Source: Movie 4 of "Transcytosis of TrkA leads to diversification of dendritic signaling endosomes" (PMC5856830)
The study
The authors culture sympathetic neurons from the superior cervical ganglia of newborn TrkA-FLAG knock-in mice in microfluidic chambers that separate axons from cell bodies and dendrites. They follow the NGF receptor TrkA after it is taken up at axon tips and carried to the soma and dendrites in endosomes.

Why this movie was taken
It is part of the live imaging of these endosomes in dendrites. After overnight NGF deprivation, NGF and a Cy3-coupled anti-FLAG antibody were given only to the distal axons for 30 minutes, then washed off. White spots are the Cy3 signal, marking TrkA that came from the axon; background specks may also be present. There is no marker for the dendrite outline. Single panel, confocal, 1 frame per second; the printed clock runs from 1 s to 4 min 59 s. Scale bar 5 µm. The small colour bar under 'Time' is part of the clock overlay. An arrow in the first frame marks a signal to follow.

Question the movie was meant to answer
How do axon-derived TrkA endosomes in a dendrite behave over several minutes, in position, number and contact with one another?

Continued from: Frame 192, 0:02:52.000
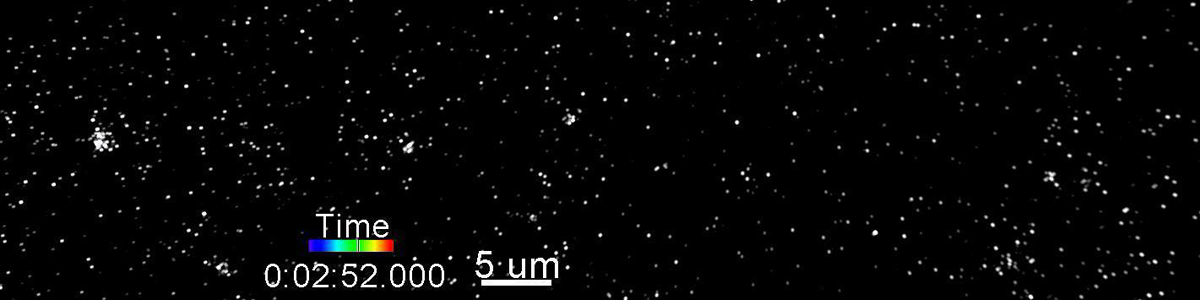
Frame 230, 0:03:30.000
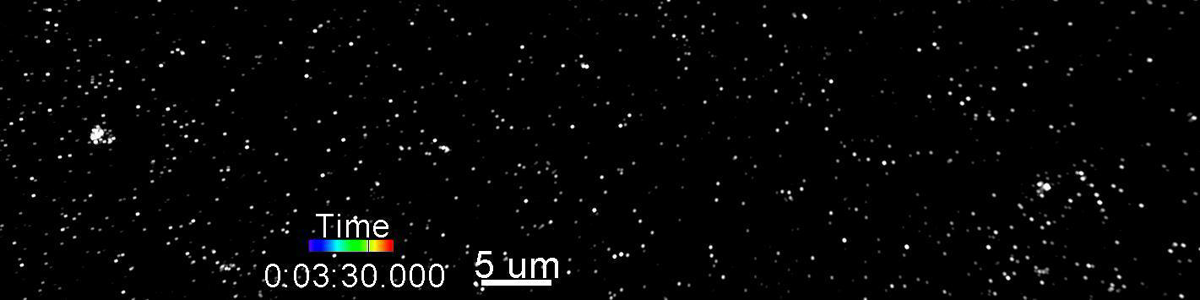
The TrkA endosome that left the parked mass now covers most of the route by alternating fast and slow transport. It speeds up after 2:53 and goes from about 25 to 52 µm out by 3:01, near 4 µm/s and traceable in nearly every second. It then creeps only about 6 µm until 3:26, roughly 0.25 µm/s, before another run brings it to 68 µm by 3:30. No net reversal appears, so the slow phase probably reflects short runs against tethers or crowding.

The cargo that had paused near 68-69 µm advances to about 76 µm by 2:56, where a dense patch stays through 3:09 before leaving toward the field edge. The joint cargo also stopped there, and the present runner now sits near its predecessor's pause site. Shared stopping places hint at local control as well as independent motors.

The mass stays parked but is not silent: at 3:14 a dim endosome separates about 3 µm from it and moves out in steps, to about 12 µm by 3:22 and 25 µm by 3:30. The mid-field cargo moves about 4 µm toward the upper border, mostly at 3:20-3:29, away from the main route, consistent with a separate neurite.

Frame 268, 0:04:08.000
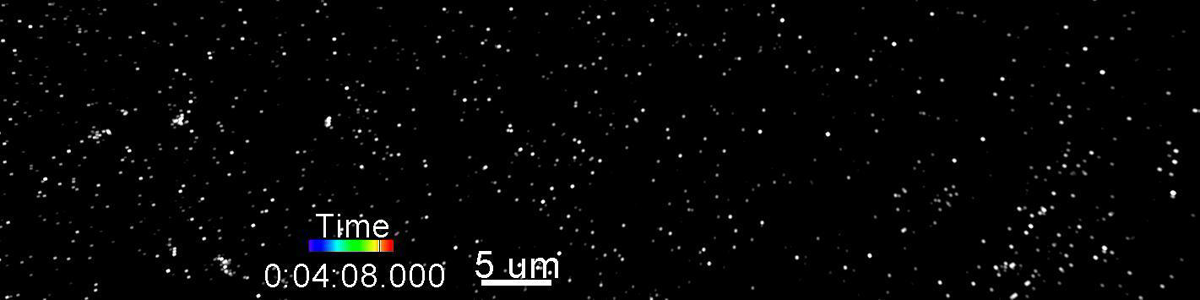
The parked accumulation now sets off almost bodily, starting a second wave of TrkA endosomes along the same route. It stays in place until about 3:52, edges outward by under 1 µm by 3:56, and at 3:57 its dense bulk lies about 3 µm out, leaving a sparse remnant. The bulk moves to 9 µm by 4:01, with a smaller piece dropped behind near 3.3 µm at 4:00-4:01. At 4:02 the piece is gone and one denser patch sits at 8 µm; at 4:03 there are two patches again, at 7 and 9.6 µm, with about the same combined signal. The pieces therefore probably separate, meet and separate again. This is a good candidate for fission, although clustered endosomes parting would look alike. The front part runs on to 16.5 µm by 4:08 at about 1.5 µm/s, while the rear one slips back from 7 to 5 µm by 4:06, so parts of one cargo can move in opposite directions.

The earlier runner leaves its 68 µm pause site, reaches 76 µm at 3:34 and is then lost near the field edge. The dim cargo released before it was gone follows to 38 µm by 3:35. A patch going from 62 µm at 3:46 to about 75 µm at 3:55, and pausing there, is probably that follower, though the track has a gap. The lower-border group remains confined.

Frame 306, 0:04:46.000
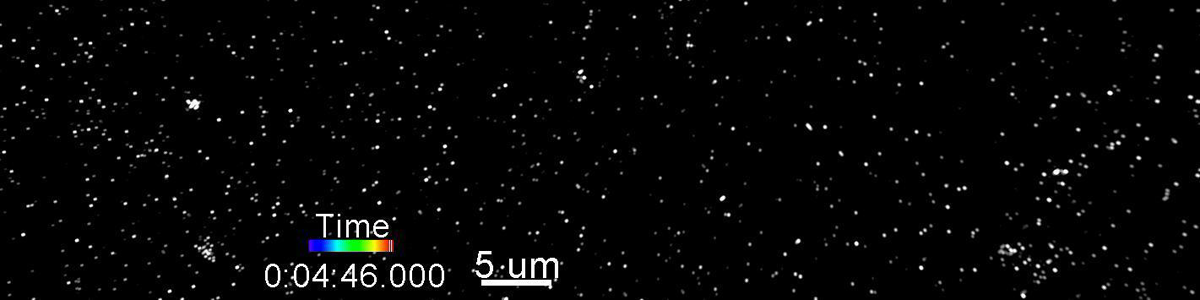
The second wave of TrkA endosomes divides into a runner and a cargo that soon stalls. The front patch advances from about 16.5 to 22 µm out by 4:14, roughly 1 µm/s, and to about 28 µm by 4:17, and then cannot be traced with confidence. Farther along, one cargo pauses near 62 µm until about 4:24, and another moves from about 54 µm at 4:30 to 64 µm at 4:43. The dense patch near 69 µm at 4:33 cannot be the latter, which is still near 56 µm, and may instead be the cargo from 62 µm; the patch there at 4:46 could be either. This again makes that zone a shared stopping place.

The rear cargo stays about 7 µm out until 4:27, then moves back about 3.5 µm to near 4 µm at 4:35, and returns to 6.5 µm by 4:40, where it is compact at 4:46. Opposing motors or a loose tether could produce this shuttling without net transport.

A small TrkA group persists at the original site through about 4:44, so its depletion was partial; by 4:46 it is no longer distinct, through departure or defocus. The patch holding near 34 µm from about 4:17 is probably the mid-field cargo, parked off the main route; the lower-border group also remains local.

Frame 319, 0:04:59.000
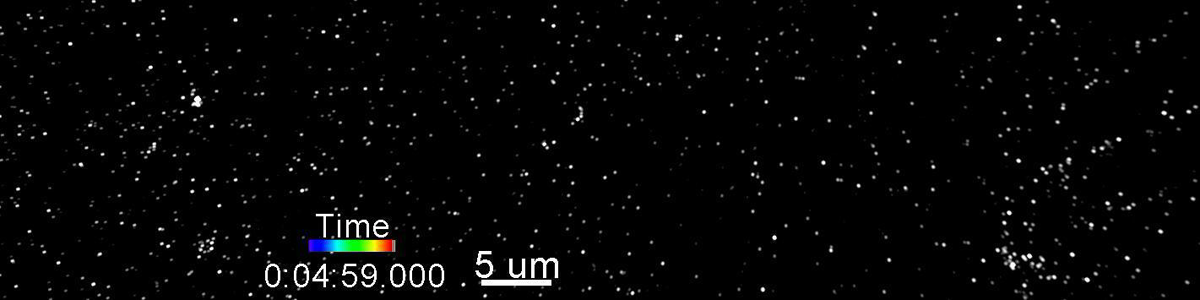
The remaining TrkA endosomes near the old release site end the movie stalled. The rear cargo gives up its earlier shuttling and stays within about 0.4 µm of one place, roughly 7 µm out, briefly loosening at 4:55. It has probably found a new holding point, and no distinct accumulation returns at the original site.

Near a shared pause zone, the far patch stays about 68 µm out through 4:48 and loosens by 4:50. A compact patch about 2 µm farther out at 4:53 and 4:57 is probably the same cargo creeping on, although its identity is uncertain by 4:59. The mid-field cargo drifts about 2.5 µm back from the upper border, reversing its earlier creep, so opposing motors or a loose tether seem likelier than one-way transport. Both lower-border groups stay confined.

Across the movie, axon-derived TrkA is held in reversible clusters and released a few endosomes at a time. Endosomes pause, run and closely associate, but fusion and fission remain unproven.

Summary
TrkA activated by NGF at axon tips is internalized and carried to the soma, and other work shows that some of these endosomes enter dendrites (PMC5811214). Here, Cy3-labelled TrkA sits in a compact accumulation, probably a cluster of endosomes, that barely creeps for more than 100 s. A smaller part separates at 1:48-1:49 and runs outward at roughly 2 µm/s with pauses, reaching about 40 µm by 2:09. Other cargoes follow at different speeds, and by about 2:06 only about half of the cluster's signal remains at its site. Two distant cargoes repeatedly approach, then travel as one compact patch from about 2:28 and hold near 76 µm until they are lost by 2:50. Another endosome leaves the cluster's vicinity after 2:31 and reaches about 68 µm by 3:30, and a dim one departs at 3:14. At 3:57 the bulk of the remaining cluster sets off; it divides within a few seconds, one part running on while another slips back and stalls about 7 µm out through 4:59. In a crossing neurite, a further cargo travels from 0:54, pauses and reverses. Individual endosomes therefore probably switch between holding and motor-driven transport.

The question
The movie answers this partly. Position is clearest: cargoes park, run, pause and restart, with long net movement outward and reversals of a few micrometres (1:59-2:03, 4:03-4:06, 4:27-4:35). Number changes as the parked patch gives rise to several resolved cargoes (1:48-2:05, 3:57-4:03), although absolute counts are unreliable because patches are grainy and dim ones disappear. Contact includes brief meetings that reopen (2:20, 4:02) and one lasting association, in which the joint patch carries roughly the summed signal of its two parts (2:28-2:40). The movie's own title card calls its events putative fission. Separation is well supported, but whether one membrane divides or clustered endosomes part is not resolved, nor is fusion, because one-second sampling, resolution and focus loss leave identities uncertain. Without an outline, placement in one dendrite is inferred from the shared path.

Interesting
Successive cargoes pause near 68-70 and 75-77 µm, and cargo already lay at the first of these sites from the start until 0:43. These could be synapses, branch points or organelle-crowded sites where TrkA signals locally. Confidence is moderate for repeated pausing and low for its cause. Imaging with PSD-95, a dendrite fill and mitochondrial or ER markers would test this.

Long runs on the main route go one way, although dendritic microtubules are commonly mixed in polarity and dynein can move late endosomes both ways in dendrites (PMC10035078). One motor or a locally biased track might dominate. Confidence is moderate for the bias in this single field. The fastest speeds, near 4 µm/s, are supported by one isolated cargo followed almost every second (2:54-3:01). EB3 comets, a soma marker, faster imaging and acute dynein or kinesin inhibition would test it.

The cluster releases cargo in bursts after long retention, with followers using the same route. It may be a reservoir whose tethers or motors are regulated, perhaps by TrkA activity. In cell bodies, TrkA multivesicular bodies give rise to single vesicles (PMC5811214); whether the separations here are a similar process is a guess. Confidence is good for partial release and low for regulation. TrkA kinase inhibition during imaging, Rab markers and super-resolution or correlative electron microscopy could test this and separate clusters from single compartments.

